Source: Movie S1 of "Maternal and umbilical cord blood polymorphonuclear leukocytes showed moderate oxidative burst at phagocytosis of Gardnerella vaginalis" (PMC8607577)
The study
The authors expose polymorphonuclear leukocytes from maternal and umbilical cord blood to Gardnerella vaginalis (GV), E. coli or Group B Streptococcus, measure the oxidative burst by flow cytometry, and use live-cell imaging to look at the response of neutrophils to GV.

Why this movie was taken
It is the live-imaging part. Neutrophils purified from the blood of a healthy adult volunteer (not maternal or cord blood) sit in a glass-bottomed dish with the probe R19-S, added 10 min before stimulation with opsonised GV. Red is R19, the fluorescent product formed when R19-S reacts with hypochlorous acid (HOCl); the grey image shows the cells. Single panel, ×20, inverted microscope; scale bar 200 µm. The printed clock runs from 00:57.200 to 242:56.000, which read as min:s is about 4 h at roughly 1 min per frame; the caption instead says a 24-s period, which may be the playback length. No unstimulated control is shown.

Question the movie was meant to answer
Do neutrophils exposed to GV produce HOCl, and how does the red signal behave over time and from cell to cell?

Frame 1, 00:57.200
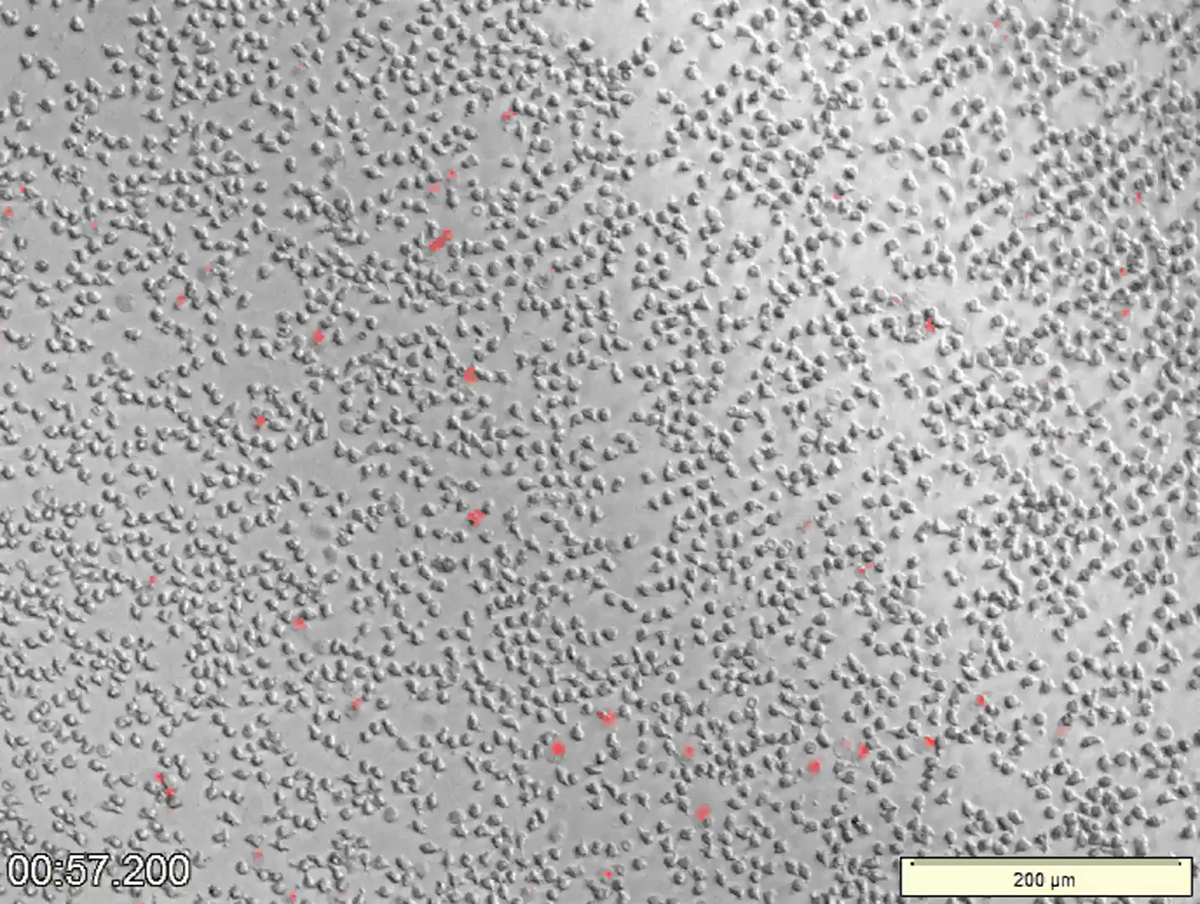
Neutrophils kill engulfed microbes partly with oxidants, and this dish tests whether *Gardnerella* triggers that chemistry. From other work, Fcγ and complement receptors bind opsonised bacteria and drive phagocytosis. NADPH oxidase then assembles on the phagosome or plasma membrane and makes superoxide, which becomes hydrogen peroxide. Myeloperoxidase, delivered from azurophilic granules, uses the peroxide and chloride to make HOCl, which converts R19-S into fluorescent R19; in mouse neutrophils fed opsonised *Pseudomonas*, R19 rose only when chloride was supplied [PMC4153692]. R19 therefore reports the end of the chain. Because its formation is essentially irreversible, brightness reflects accumulated product minus any that leaks or bleaches, not the current rate of HOCl production.

At about one minute on the clock, the population is almost entirely R19-negative: roughly 40 spots lie among some 2,300 neutrophils, under 2%. Many cells are angular or elongated rather than round, suggesting that they have settled on the glass and begun to spread or polarise. The bacteria cannot be resolved, so uptake cannot be judged. The early R19 could mark fast responders, but cells primed by purification or glass contact, or damaged cells, are equally plausible; many spots lie a few micrometres off any well-defined cell body. Without an unstimulated control, these spots serve best as the baseline.

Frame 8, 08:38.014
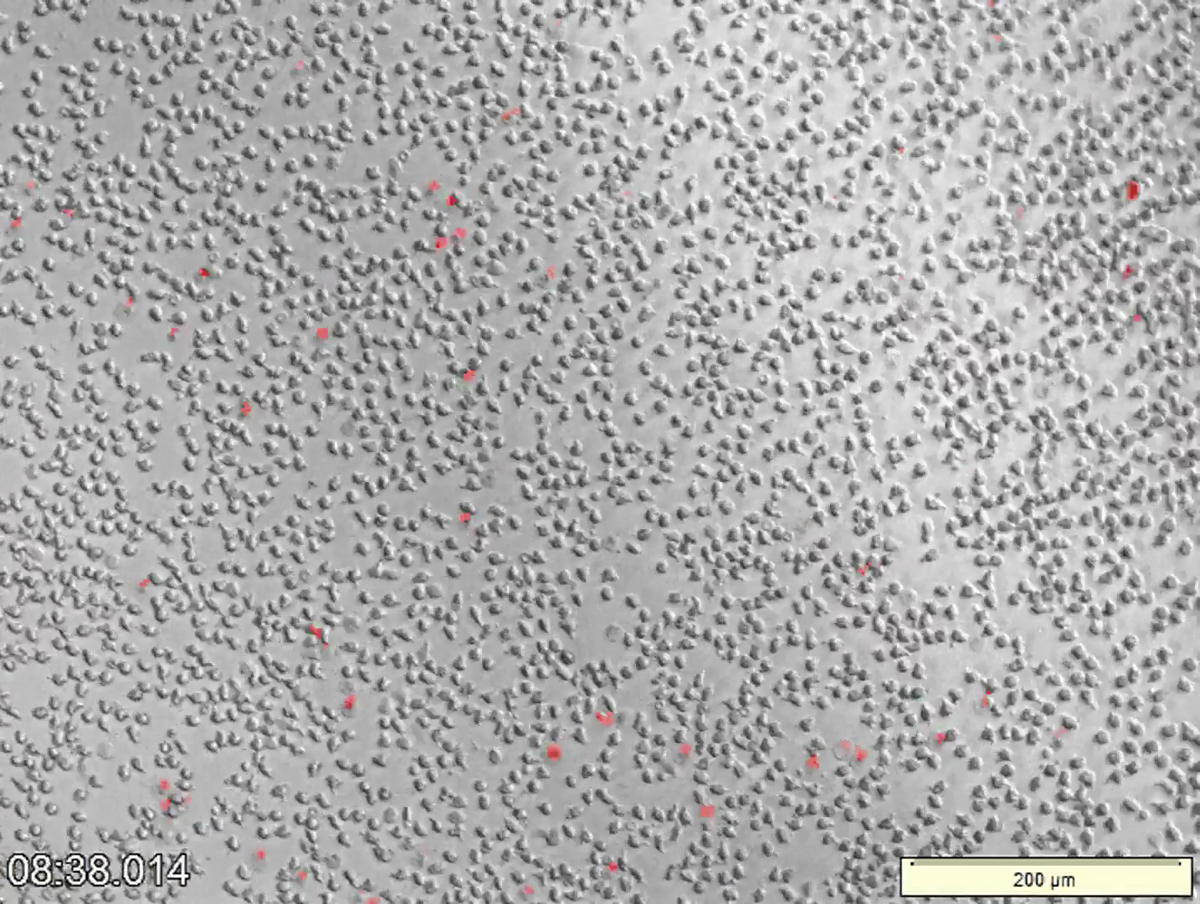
The neutrophils are crawling fast, shifting about 8 µm each minute, while the first small gain in HOCl product appears: R19-positive spots rise from about 40 to 45 over these eight minutes. Nearly all other cells stay negative. The positives behave differently from the crowd. They shift only about 2 µm per minute while neighbours stream past, so many are probably adherent or damaged cells carrying product made before imaging began.

The brightest spot, in a crowded area, is less than it seems. At about four minutes it is two small, close positives, and by 7–9 minutes they overlap into one intense patch, so contact explains much of the gain. Another spot in a sparser area disappears within the first few minutes; because R19 does not revert, that cell probably moved, left focus or lost its dye.

A few cells lie flat, pale and motionless without R19 among crisp, crawling neighbours. They may be overspread or dying neutrophils. The lag before wider production may reflect time for bacteria to settle and be engulfed, but neither step is visible.

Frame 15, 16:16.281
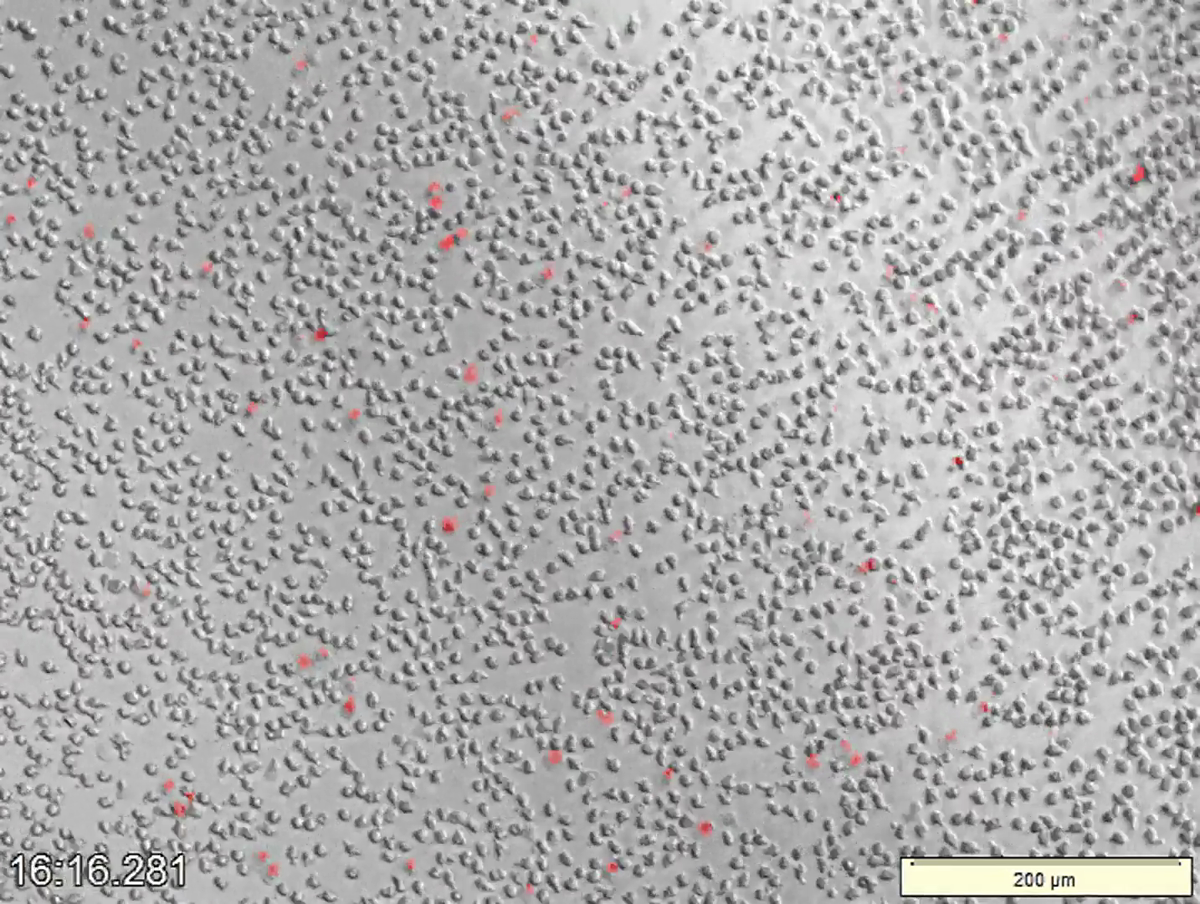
HOCl product is now clearly accumulating, but in single, mostly motionless cells: R19-positive spots reach about 55, from 40 at the start, and their summed signal is about one and a half times the first value. Most neutrophils still crawl at about 8 µm per minute without R19.

The new positives are telling. At several sites a flat, pale cell that had lain still and negative for minutes gains a small R19 spot between about 10 and 16 minutes, and the spot stays there. R19 sits about 5 µm to one consistent side of the pale body, most likely a small offset between the two images. A gain in place beside a fixed cell is better evidence for new product than a spot that arrives. Flattening first and R19 afterwards suggests cells dying or spreading irreversibly while their myeloperoxidase is still active, rather than motile cells killing bacteria, though neither death nor bacteria is marked.

The bright spot in the crowded area separates into its two parts, then overlaps again, so its changes are positional. With no unstimulated control, the rise cannot be attributed to *Gardnerella*.

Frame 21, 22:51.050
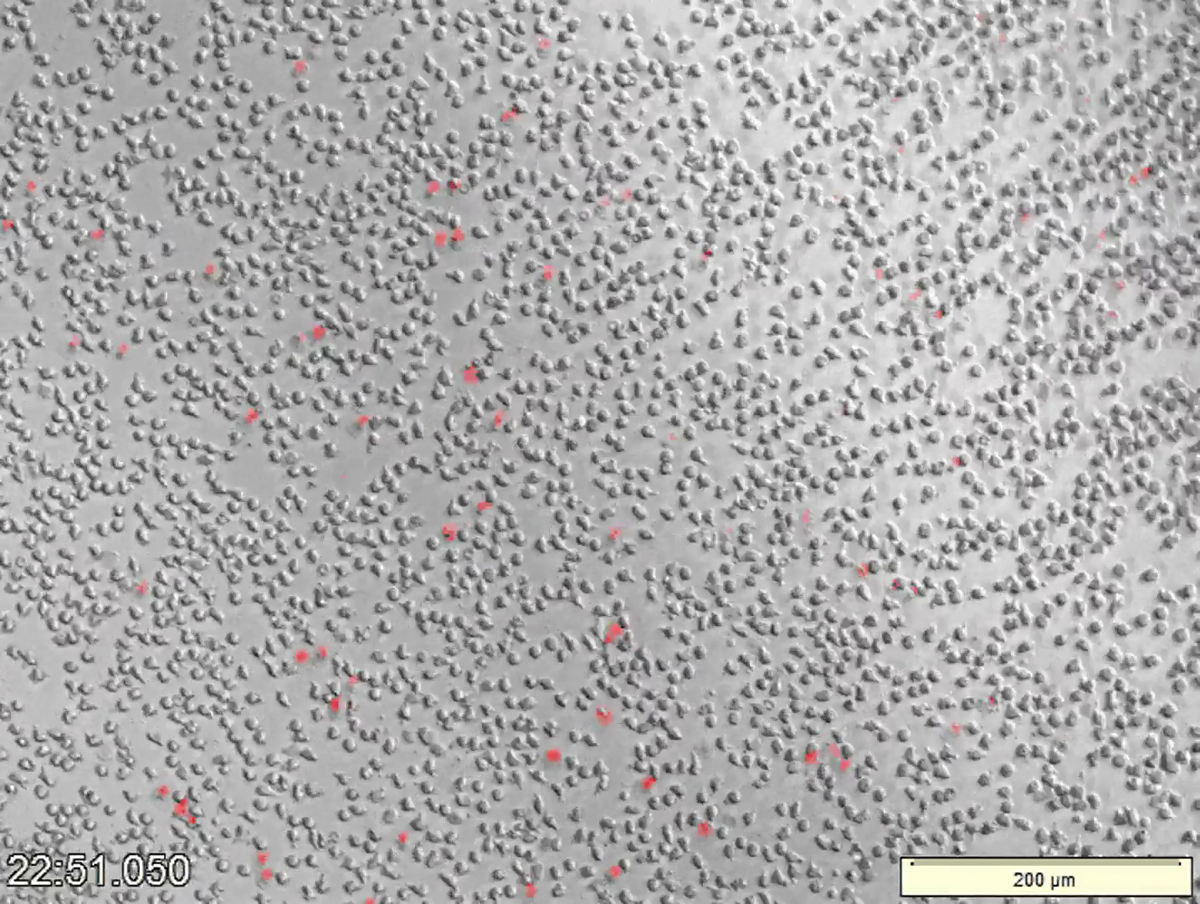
The accumulation of HOCl product continues at nearly 23 minutes: R19-positive spots number just over 60 and the summed signal is about 1.8 times that at the start. It remains confined to under 3% of cells, and there is no synchronous response. Most positives shift by about a cell diameter or less while negative neighbours crawl past and open a clearing among them.

Several more spots appear from about 18 to 22 minutes beside pale, flat, stationary cells, and sites that turned positive earlier grow brighter in place. A steady gain at fixed sites is hard to explain by overlap or by carriers moving in. Elsewhere focus or movement still matters: one positive near the right side vanishes for a minute, then returns in almost the same place. The bright spot in the crowded area stays parted as two weaker positives, confirming that its peaks came from overlap.

In other work, opsonised particles often trigger a neutrophil burst within minutes. A slow, one-by-one gain in immobile cells fits gradual cell damage or death at least as well as delayed phagocytosis; the movie cannot separate them.

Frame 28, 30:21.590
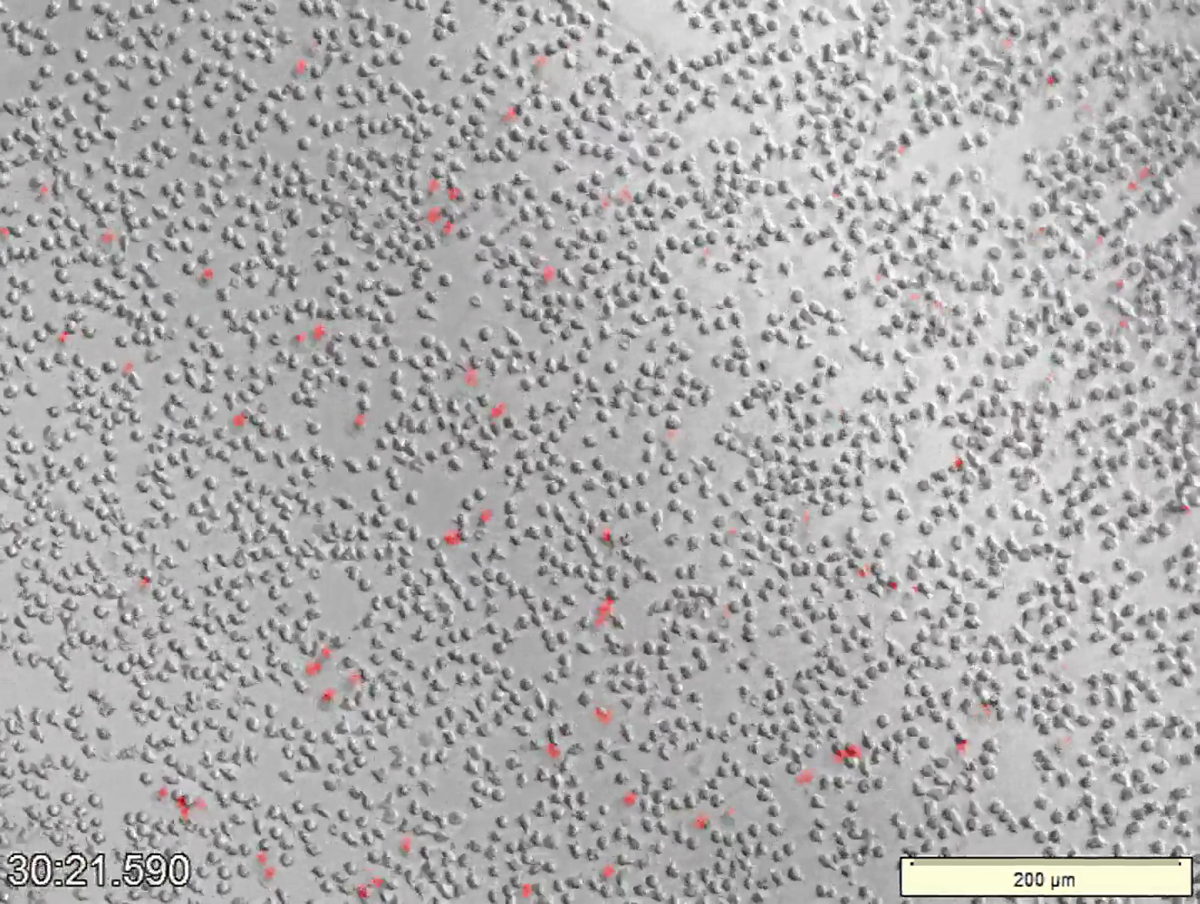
The neutrophils keep crawling and spread more evenly where they had been banded together, and the positive minority is still growing: at 30 minutes nearly 70 R19 spots carry about twice the initial signal, while some 97% of cells remain negative.

One sequence shows how a cell can turn positive. Low in the field and right of centre, a compact cell becomes a pale, flat disc by about 13 minutes. It stays put and negative until about 26 minutes, then gains R19 that persists and strengthens. The delay of more than ten minutes suggests that flattening is not itself caused by a large burst; the HOCl may come later from enzyme still active in a spread or dying cell. Near the right-hand clearing, by contrast, another spot brightens for several minutes and then fades, more consistent with focus or overlap.

The positives differ in mobility. One stays almost fixed as negative cells gather beside it and disperse. In the upper centre two shift together by about 15 µm toward another positive pair, as slow living cells or as bodies carried by neighbours. Crawling alone evidently does not produce detectable HOCl, because the fastest cells stay negative.

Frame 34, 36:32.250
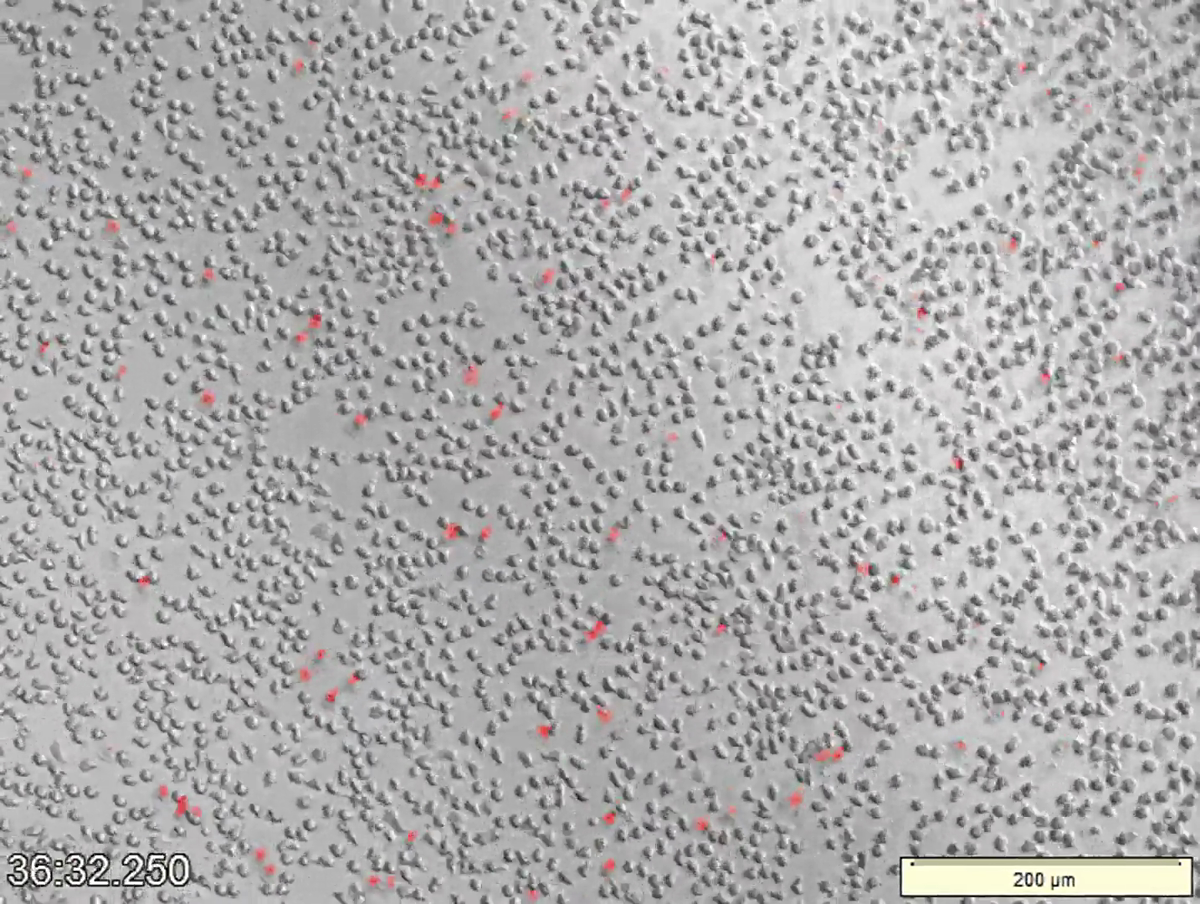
HOCl product continues to build in scattered cells at about 36 minutes: roughly 70 R19 spots now carry a little over twice the starting signal, and many sites positive since 10–25 minutes are brighter in place. Most neutrophils still migrate without detectable product. A spot at the right that is clear only in the last two time points could be a new responder, but arrival of an already positive cell would look the same.

Below and right of centre, something new is happening. A pale, swollen, R19-negative cell has lain in an open patch since about 31 minutes, and by 36:32 several neutrophils are closing around it. In other work, a dying neutrophil can attract others, so this cell is a plausible lure, though no signal is visible.

Beside the right-hand clearing, one almost stationary positive dims while negative cells crowd around it, then brightens again in place; overlap or focus explains this better than a burst switching off and on. A few positives do travel: one left of centre covers about 25 µm and another low in the field about 20 µm. They could be crawling or be carried, so movement alone does not show that a carrier is alive.

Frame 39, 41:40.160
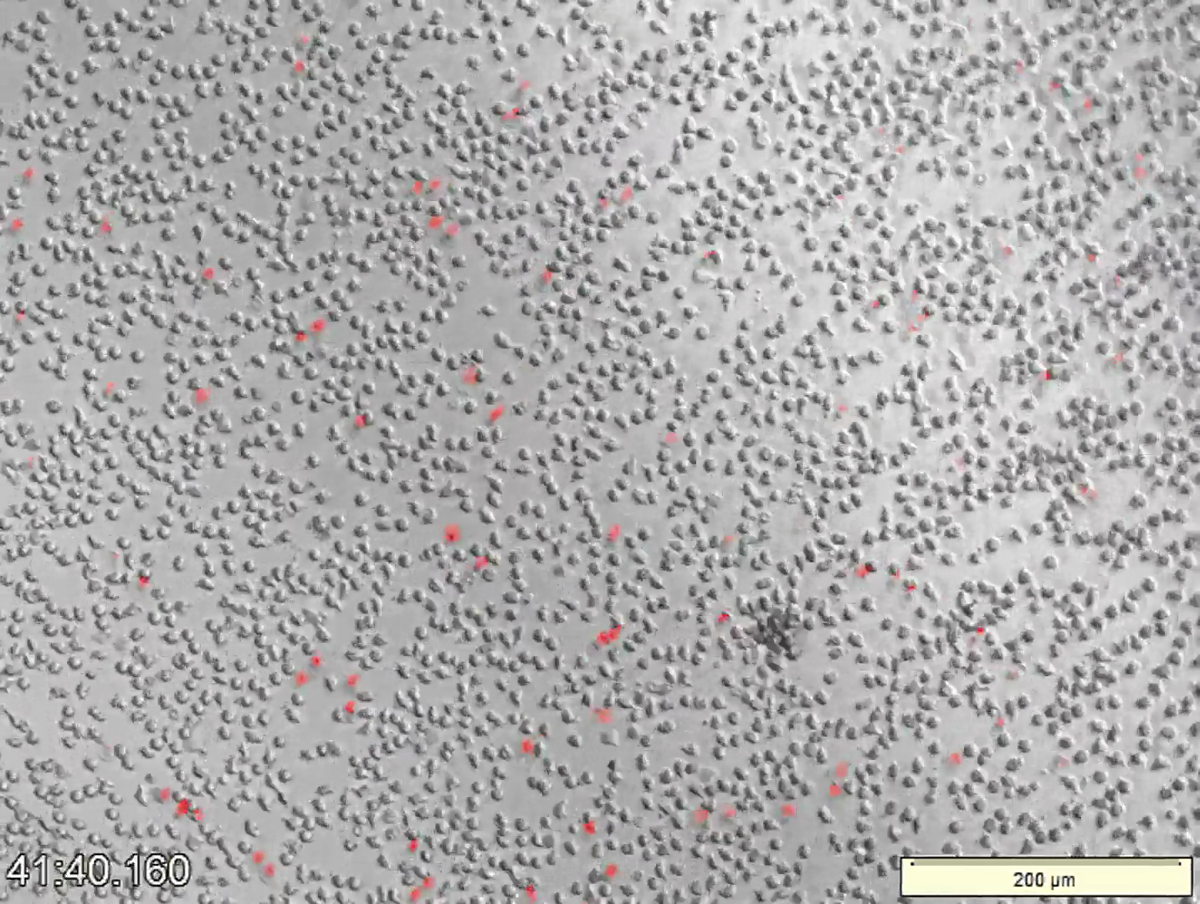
Some neutrophils have switched from dispersed crawling to local gathering. Around the pale, swollen cell below and right of centre, elongated neighbours converge by 37:30, pack into a dense cluster roughly 40 µm across within another minute or two, and hold it to 41:40. The cluster forms on the very site where the pale cell lay for about five minutes, and covers it. The speed, elongated shapes and single focus suggest directed recruitment to a dying neutrophil, an early swarm. In other work, damage signals at such a core and leukotriene B4 from the first arrivals draw in more cells [PMC7372224]; here the order of events supports a trigger, but the chemical relay is a guess.

The cluster itself shows no R19, so aggregation has not brought detectable HOCl production. A positive cell near its left edge predates it and only shifts to and fro by about 15 µm; the pale cell, not this one, lies at the focus.

Elsewhere R19 keeps accumulating: just over 70 spots, with more than twice the initial signal. One on the right fades after about 37:30, while another nearby repeatedly dims and returns, so brightness of a single cell remains less reliable than the population trend.

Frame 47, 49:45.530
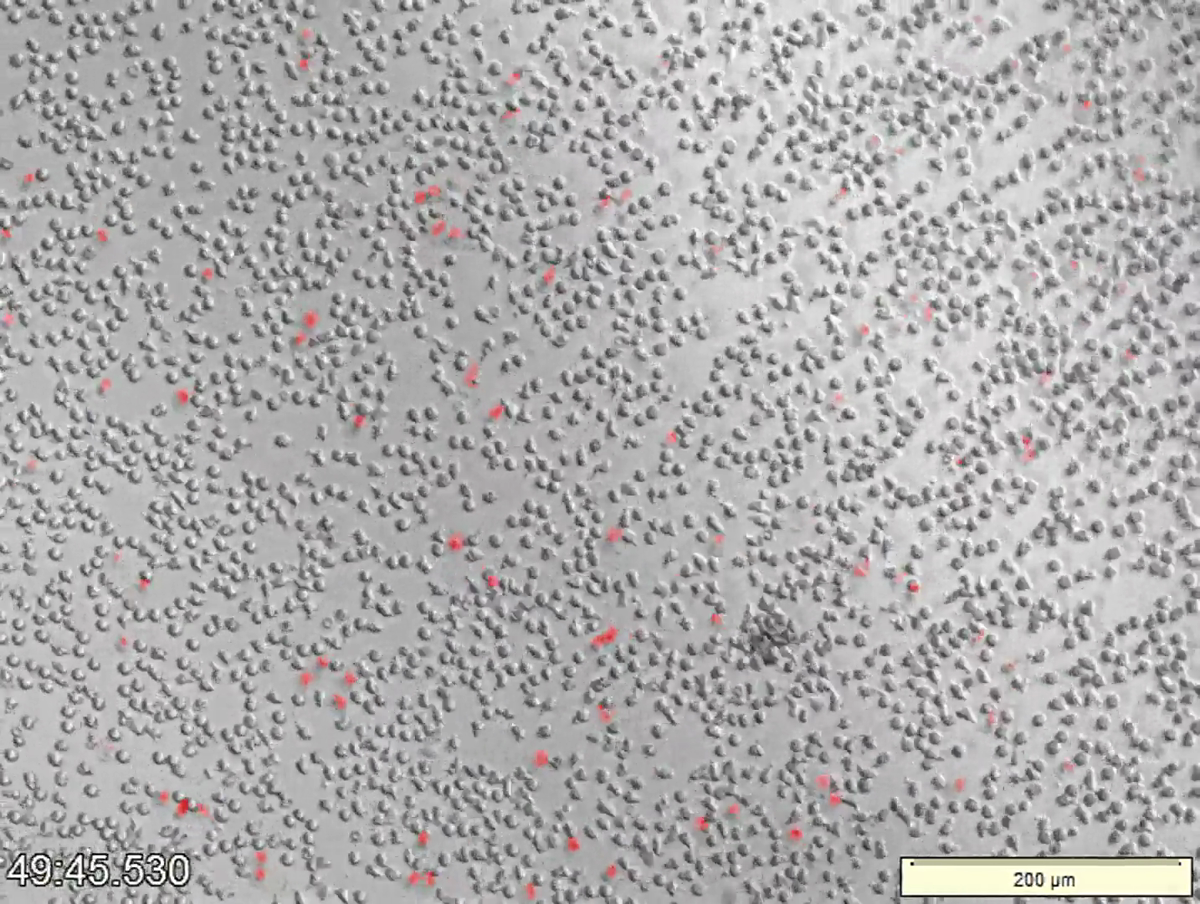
The neutrophil aggregate has stopped building and begun to loosen without detectable HOCl product. It stays compact at the same site until about 45–46 minutes, then its centre thins and gaps appear between cells, though it remains recognisable at 49:45. Lasting at least eleven minutes, around what had been a single pale cell, favours a local attractant or adhesion; without continued growth it looks like a small, self-limiting swarm. In other work, desensitisation of leukotriene B4 receptors makes clustered neutrophils arrest and hold together while recruitment stops [PMC8648768]. Loosening here therefore points more to a fading signal, or a core already cleared or covered, than to desensitisation. The R19-positive cell beside it drifts only about 15 µm.

Elsewhere the positive minority grows to almost 80 spots and two and a half times the starting signal. On the left, a compact neutrophil turns pale and flat at about 40 minutes and gains R19 in place from about 43 minutes, a faster version of the sequence seen earlier.

Crawling neutrophils refill the right-hand clearing. An R19-positive patch at its edge moves roughly 50 µm as the crowd reorganises, then looks brighter from about 48 minutes; overlap or new product could explain this. Recruitment and HOCl production remain uncoupled.

